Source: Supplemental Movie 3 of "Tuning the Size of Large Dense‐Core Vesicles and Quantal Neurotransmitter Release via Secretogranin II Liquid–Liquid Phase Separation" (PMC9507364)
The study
The authors ask what sets the size of large dense-core vesicles in mouse adrenal chromaffin cells. They study SgII, a protein of the vesicle interior, in cells and as purified protein, and test how it behaves at different pH and ion concentrations.

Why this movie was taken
It is part of the test-tube description of SgII with calcium, an ion abundant in secretory organelles. There are no cells in the field. Mouse SgII tagged with mCherry, made in HEK293S cells and purified, is used at 10 µM, pH 7.5, with 50 mM Ca2+ at about 25 °C, and imaged on a coverslip by confocal microscopy. Red is mCherry fluorescence and shows where SgII-mCherry is concentrated; black is background. Single panel. The printed clock runs from 0 to 213 s over 214 frames, so about 1 s per frame. Scale bar 30 µm. The delay between adding calcium and 0 s is not stated.

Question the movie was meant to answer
How is SgII-mCherry distributed in solution with calcium, and do the shape, size, number or position of the fluorescent bodies change over time?

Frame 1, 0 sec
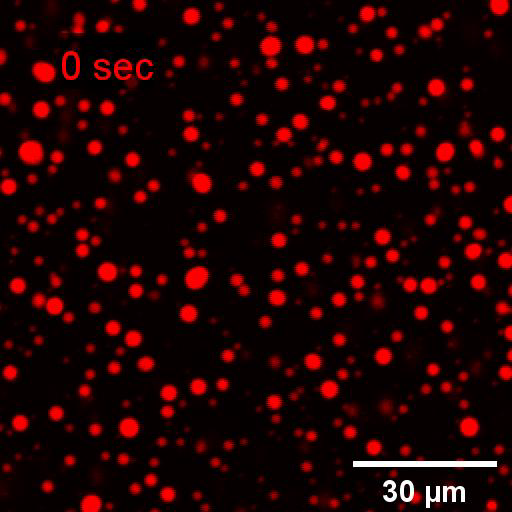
Secretogranin II is a very acidic granin that cells store in the lumen of large dense-core vesicles. Granins are known to bind calcium with low affinity but high capacity, and chromaffin vesicles hold total calcium in the tens of millimolar. Calcium probably neutralises and bridges the acidic side chains, so that SgII chains prefer each other to water. Here that chemistry is isolated: there is no membrane, cargo or partner protein, only SgII-mCherry with 50 mM calcium at pH 7.5, which is near-neutral, as in the early secretory pathway, rather than acidic like a mature vesicle.

By 0 s the protein has already demixed. SgII-mCherry is concentrated in hundreds of separate bodies, from about 1 to 5 µm across, in a dark, protein-poor surrounding solution, so their formation was missed. Most are round, as surface tension would make a liquid, whereas a solid aggregate would tend to be irregular. Roundness alone does not prove fluidity. A few of the largest are oval, perhaps droplets still relaxing after a merger, and several neighbours touch while remaining distinct. Faint, blurred bodies probably lie out of the focal plane. The test now is whether touching bodies fuse and round up, and whether the population coarsens into fewer, larger droplets.

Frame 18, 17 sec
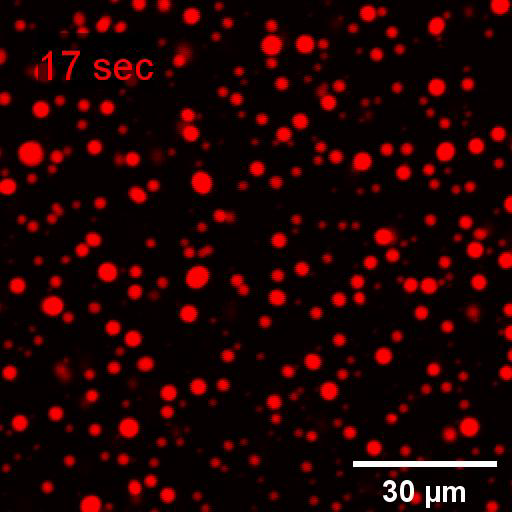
SgII-mCherry is behaving as a liquid: droplets that meet can coalesce, and surface tension then pulls them toward a sphere. A blurred droplet drifts into focus beside a neighbour in the left half of the field, touches it by about 6–8 s, forms a dumbbell, then a peanut, and is a smooth oval by 14–17 s. Just below, another pair joins around 11 s and is nearly round by 17 s; lower still, a larger pair has become one round body. Rounding over several seconds suggests a viscous liquid with low surface tension, since water drops this small would round almost instantly.

Most other droplets barely move, probably because they rest on the coverslip, while mobile blurred ones keep arriving, probably by settling. Each fusion lowers the count, but arrivals offset it. Several touching pairs remain separate, so contact alone is not enough. The large ovals persist, perhaps relaxing slowly or pinned to glass.

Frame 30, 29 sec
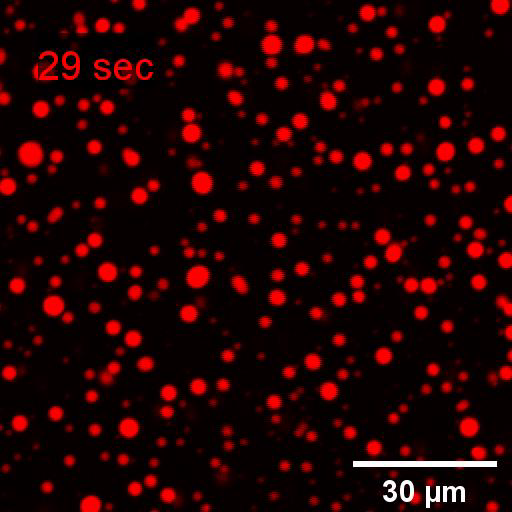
SgII-mCherry keeps coarsening by coalescence, and the merged bodies keep relaxing. In the upper left, a blurred droplet swings round a resting one, touches it by about 21 s, forms a pear shape by 23–25 s and is a stout oval by 29 s. A pair further toward the top joins around 21 s and becomes an oval, while one fused body that was oval at 17 s is now round. Protein in the droplets therefore still flows rather than having set into a gel.

Two pairs that looked like touching neighbours at 17 s have since merged into elongated bodies, so some separate contacts are only delayed, probably until the thin solution film between them drains. Other pairs remain distinct, and one blurred droplet slid away from its neighbour, perhaps having only overlapped it at a different height.

The two largest ovals part ways. The upper one has nearly rounded (length/width about 1.16 at 17 s, 1.09 at 29 s), as a slowly relaxing liquid would. The central-left one has changed little (1.17 to 1.14), which fits slower relaxation in a bigger droplet but also pinning to the glass.

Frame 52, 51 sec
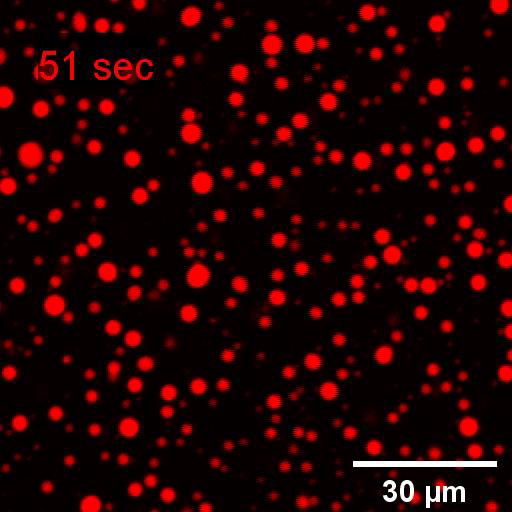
SgII-mCherry is still fluid enough to finish earlier mergers, while new ones continue. The touching pair near the top edge forms an elongated body by 36–40 s and is nearly round by 51 s; another pair just below it also becomes one sphere. The elongated body right of the large central-left oval shortens only gradually and is still slightly oval, so relaxation times vary, probably with droplet size, progress of fusion and drag from the glass.

That large oval became nearly round by 45 s, which favours slow relaxation over permanent pinning. A small blurred droplet then fuses with its upper edge at about 47 s; the resulting bump is shrinking but still visible at 51 s. At lower left, another newcomer has just met a resting droplet, forming a pear shape by 51 s.

Settling gains support: two blurred droplets sharpen and then stay put, one after brushing past a neighbour without fusing. Several resting pairs still remain separate. Small isolated droplets have not visibly shrunk, so growth here comes mainly from coalescence, not from protein diffusing from small droplets to large ones (Ostwald ripening).

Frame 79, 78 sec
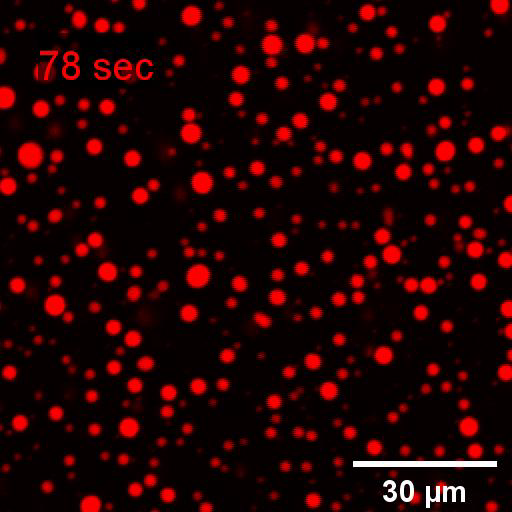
Coalescence of SgII-mCherry now depends mainly on mobile droplets reaching resting ones, and the merged protein still flows. A small blurred droplet meets the large body in the upper right at about 56 s and is engulfed by 60 s; the enlarged body is a tilted oval at 64 s and nearly round by 78 s. Near the centre, another arrival joins a small droplet by 69 s, and the product is almost round 9 s later. Two more resting droplets, one just left of that large body and one below centre, gain partners after about 69 s and are still elongated.

Earlier mergers also finish: the pear-shaped body at lower left and the large central oval are now round, so the latter was not permanently pinned.

Many close resting pairs remain separate. They are probably held by the glass with a thin gap between them, which blur would hide, so supply from above may set the pace of growth. Small isolated droplets still show no clear shrinkage.

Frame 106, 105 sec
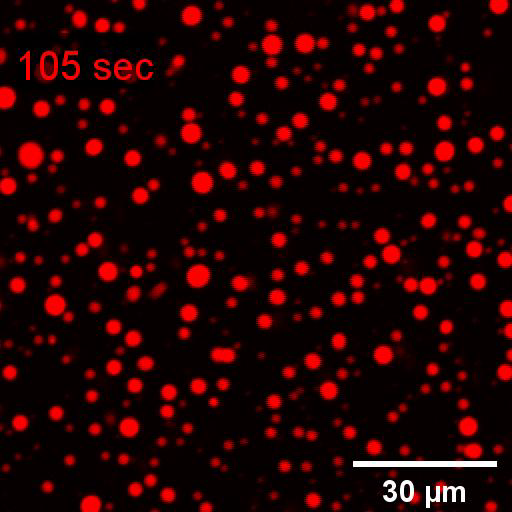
SgII-mCherry still flows nearly two minutes in, and mobile droplets still feed growth by fusing with resting ones. The two elongated bodies noted at 78 s are both round: the one below centre by about 87 s, the one beside the large upper-right body by 105 s. Left of centre, a blurred arrival joins a small droplet by 92 s, passes from a pear shape to an oval and is a larger, nearly round droplet by 105 s. A droplet in the right half also gains a partner at about 92 s and rounds up. Below centre-left, a newcomer sharpens into focus, touches a resting droplet by 100 s and is a short capsule at 105 s.

Encounter does not guarantee fusion. One blurred droplet passes two resting ones and separates again, probably at a different height. A small, dim pair left of centre becomes a rod yet stays elongated for over 20 s, so size alone does not set relaxation; it may be incompletely fused or held in place.

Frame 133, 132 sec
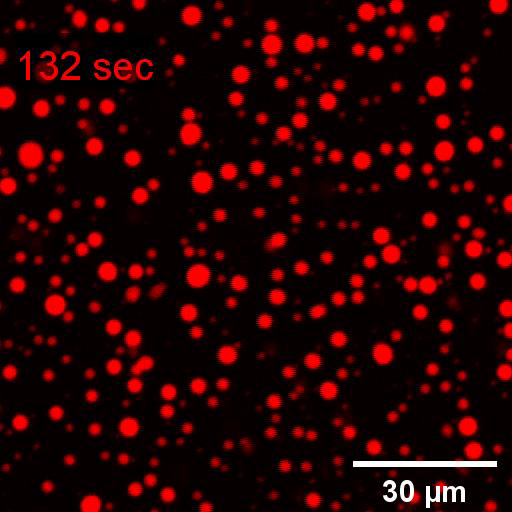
SgII-mCherry still flows past two minutes, and new mergers keep coarsening the droplets. The capsule below centre-left shortens to a stout oval by 110–114 s and is round by 132 s, so it relaxed over some 25–30 s. Fresh fusions have begun: a blurred newcomer comes into focus against a droplet further left at about 128 s and forms a pear-shaped body by 132 s. Another drifts in from the left, meets a droplet near the centre at about 130 s, and by 132 s the two make one slanted pear, so fusion there has probably begun.

Contact still often fails. Left of centre, a blurred droplet overlaps a small one at about 123 s, then sits apart on its other side, probably having passed above it. One seemingly resting droplet slid about 2–3 µm by 118 s and stopped, so adhesion to the glass is not absolute.

The dim rod is still elongated after roughly 50 s, but it is shortening: its length/width falls from about 1.8 at 105 s to 1.7 at 132 s. Its protein therefore still yields, far more slowly than in ordinary mergers, perhaps because the glass drags on it or because the material there is locally stiffer.

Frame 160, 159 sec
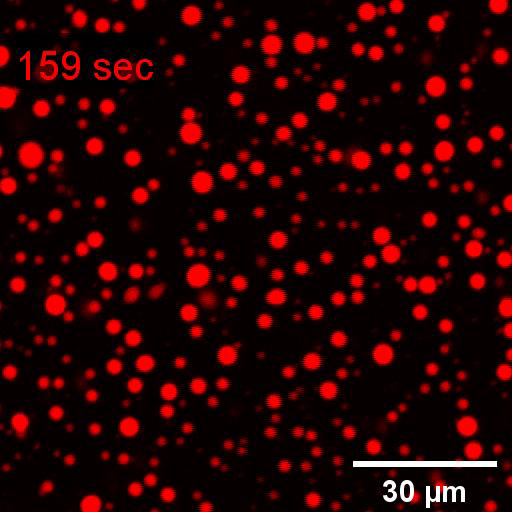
SgII-mCherry still flows at over two and a half minutes. The pear-shaped body at lower left becomes a stout oval by about 146 s and is nearly round by 159 s, about 30 s after contact. The slanted pear near the centre shortens to an oval by 139–143 s and is one larger, round droplet by 150 s. A new partner has just reached a droplet near the lower left edge, making a pear shape by 159 s. With no clear slowing from earlier mergers, there is no sign yet of general hardening.

Settling also adds separate droplets. One blurred droplet leaves a neighbour's side, sharpens and comes to rest by 146 s. Another lands near a small resting droplet, which shifts; the two end up side by side, unfused. A third passes the large central-left droplet at about 154 s and separates, probably at a different height.

The dim rod shortens only slightly. Its neighbour, nearly round in the first half-minute, has been stretching slowly without visibly fusing and is now clearly oval (length/width about 1.3). Surface tension alone would not pull a drop out of round, so something local, such as uneven wetting or pinning on the glass, is likelier than ageing of the whole protein phase.

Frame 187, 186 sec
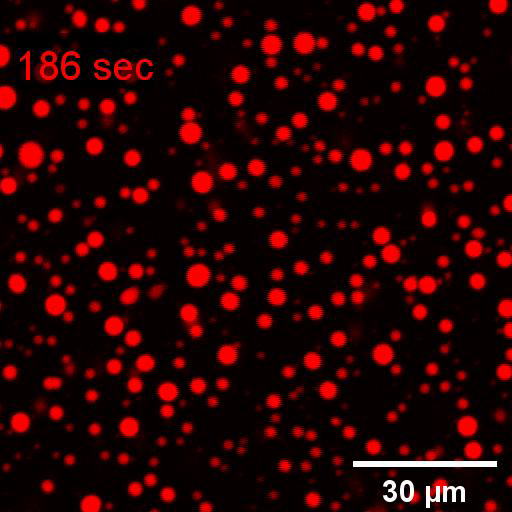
SgII-mCherry is still liquid at about three minutes, and this interval brings a cluster of fusions at about the earlier pace. The blurred droplet beneath the large central-left body sharpens against a small neighbour at about 164 s, merges by 168 s and is round by 182–186 s. Above the large body, a small mobile droplet fuses with a larger resting one at about 163–165 s, and the product rounds over a similar time. The lower-left pear is now round, and a droplet near the left edge gains a partner by about 168 s and is nearly round by 186 s. Droplets of this size lose their elongation with a time constant of about 8–11 s, against about 7–11 s in the first minute.

One of the two stubborn elongated bodies takes in a small neighbour by 172 s and shortens to an oval, but several times more slowly than ordinary mergers. Its dim companion stays tilted and elongated, shortening only slightly. Both still yield, so neither is fully set; slow flow confined to this one spot favours drag or pinning on the glass over general hardening, though the material there could also be locally stiffer.

Two small droplets at lower left, separate at 159 s, now form a short rod. Elsewhere, a newcomer settles against a larger droplet by about 177 s without fusing, so contact still does not ensure merger.

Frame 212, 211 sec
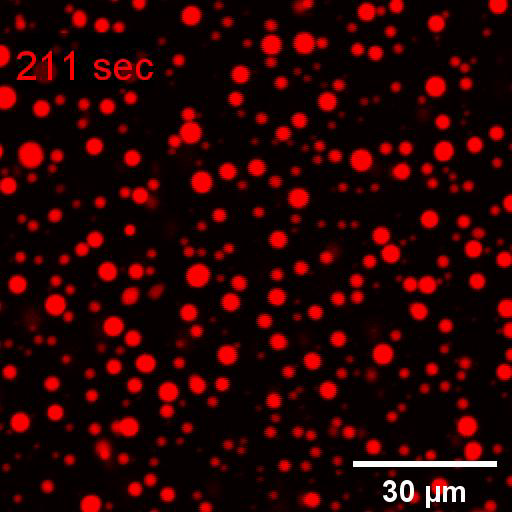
SgII-mCherry remains liquid to almost the end of the recording. A blurred droplet near the centre passes two resting ones without merging, then joins a small third by about 198 s; the product still bulges on one side, but is nearly round by 203 s and a larger sphere by 211 s. The short rod at lower left and the droplet in the right half with a blurred partner are now round too, while newer mergers remain oval or pear-shaped.

Another mobile droplet, beneath the large central-left body, travels roughly 15 µm, then sharpens and rests alone, supporting settling as the source of new droplets. A newcomer now touches a large upper-left droplet without visible fusion, and the dim rod stays elongated, a local exception.

Over 3.5 min the condensed protein therefore grows coarser by coalescence without clear general hardening: bodies wider than 4 µm at least double. Their total number does not fall but rises by about a tenth, because arrivals outpace fusions. Such fluidity could let granin condensates merge inside forming vesicles, but this movie has no membrane or calcium-free comparison, so it cannot show that or calcium's necessity.

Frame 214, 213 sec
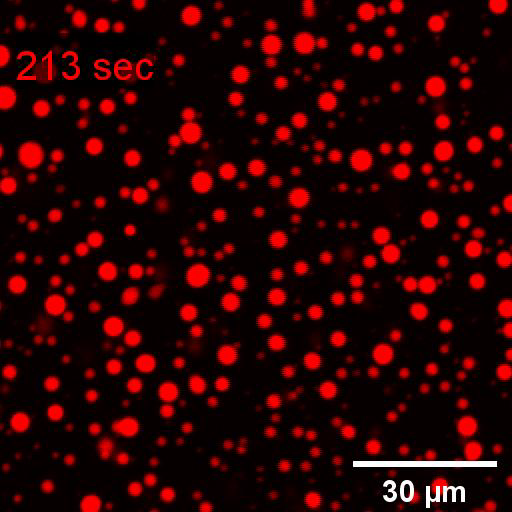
SgII-mCherry shows no clear new coalescence in the final 2 s, which is unsurprising because earlier mergers took about 10–30 s to round up. The recently merged bodies, including the pear at lower left, stay oval or pear-shaped, and resting droplets hold their places.

Only suspended droplets move appreciably. A blurred one slides a few micrometres clear of a resting droplet left of centre, and another leaves a small droplet right of centre. Both neighbours remain intact, so these were probably overlaps at different heights, or contacts too brief for the solution film to drain. Below the large droplet at lower right, a blurred droplet sharpens and brightens with little sideways movement, as expected if it is settling. An elongated body at the top edge changes from tilted to nearly upright, suggesting that two droplets are moving round each other or tumbling as a pair.

The dim rod is unchanged. The recording thus ends with droplets still arriving and mergers unfinished, before the population has reached a final size.

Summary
SgII is an acidic granin that binds much calcium at low affinity (PMC2916839). With 50 mM calcium, probably bridging its acidic side chains, as acidic stretches do in the related chromogranin B (PMC9526250), purified SgII-mCherry is already demixed at 0 s into hundreds of mostly round, protein-rich droplets about 1–5 µm across. The condensed protein behaves as a viscous liquid. Droplets that fuse form dumbbells, pears or capsules, and surface tension rounds most of them within about 10–30 s. Fusion is visible by 6–8 s and recurs throughout. The capsule below centre-left, joined at about 100 s, is round by 132 s. Most bodies 3–4 µm across lose their elongation with a time constant of about 6–11 s, both early and late, so general hardening is not apparent over 3.5 min. Most droplets rest in place, probably on the coverslip, while blurred, mobile ones arrive, probably by settling, and either fuse or come to rest separately. Coarsening is therefore local and gradual, and mergers are still unfinished at 213 s.

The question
SgII-mCherry is distributed as discrete, mostly round droplets in a protein-poor solution (0 s). Shape and size clearly change: bodies merge, elongate briefly and become larger spheres (0–17, 100–132 and 198–211 s). Most positions are stable, with a mobile minority drifting into focus. Each fusion lowers the number by one, yet arrivals outpace this: about 225–250 bodies early become 255–270 at the end, counting touching pairs as one. Bodies wider than 4 µm at least double, and fluorescence in the plane rises by about 30%, as expected if droplets keep settling into it. The movie answers the question clearly for distribution, liquid-like fusion and position, but only partly for number, because one focal plane misses suspended droplets. Droplet formation was missed, and without a calcium-free control or other pH, the movie cannot show that calcium is required.

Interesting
1. Some neighbours stay separate for the whole movie. In one pair right of centre, each member grew by about 0.5 µm or more, the lower one by a visible fusion at about 20–25 s, yet the two never merged with each other. They can therefore probably fuse, and something at their own contact stops them: a thin solution film, adhesion to the glass or surface charge. At half brightness a gap of about half a micrometre or more remains, so they may not truly touch. I am confident they persist, less so of contact. Test with z-stacks, passivated glass, different salt levels, or optical tweezers pushing droplets together.

2. A dim rod left of centre forms from two droplets at about 80–92 s and stays elongated to 213 s, though it shortens slowly (length/width about 2.0 to 1.5). Its neighbour stretches gradually, fuses with a small droplet by 172 s and also rounds several times more slowly than other mergers. Drag or uneven wetting at one sticky patch of glass is likeliest; local gelling or stalled fusion is possible. My confidence in the cause is low. Test with FRAP and z-stacks on coated and uncoated glass.

3. Small isolated droplets show no clear shrinkage beside large ones: those under 2 µm change by a median of less than 0.1 µm, so growth is mainly by coalescence. Protein does exchange with the solution, because in the companion FRAP movie whole bleached droplets regain most of their brightness, but only over about 10 min. Confidence is moderate, as 3.5 min is short. Test with longer tracking and by mixing droplets carrying two different tags. If this also holds inside cells, fusion could affect granule size more than ripening does.

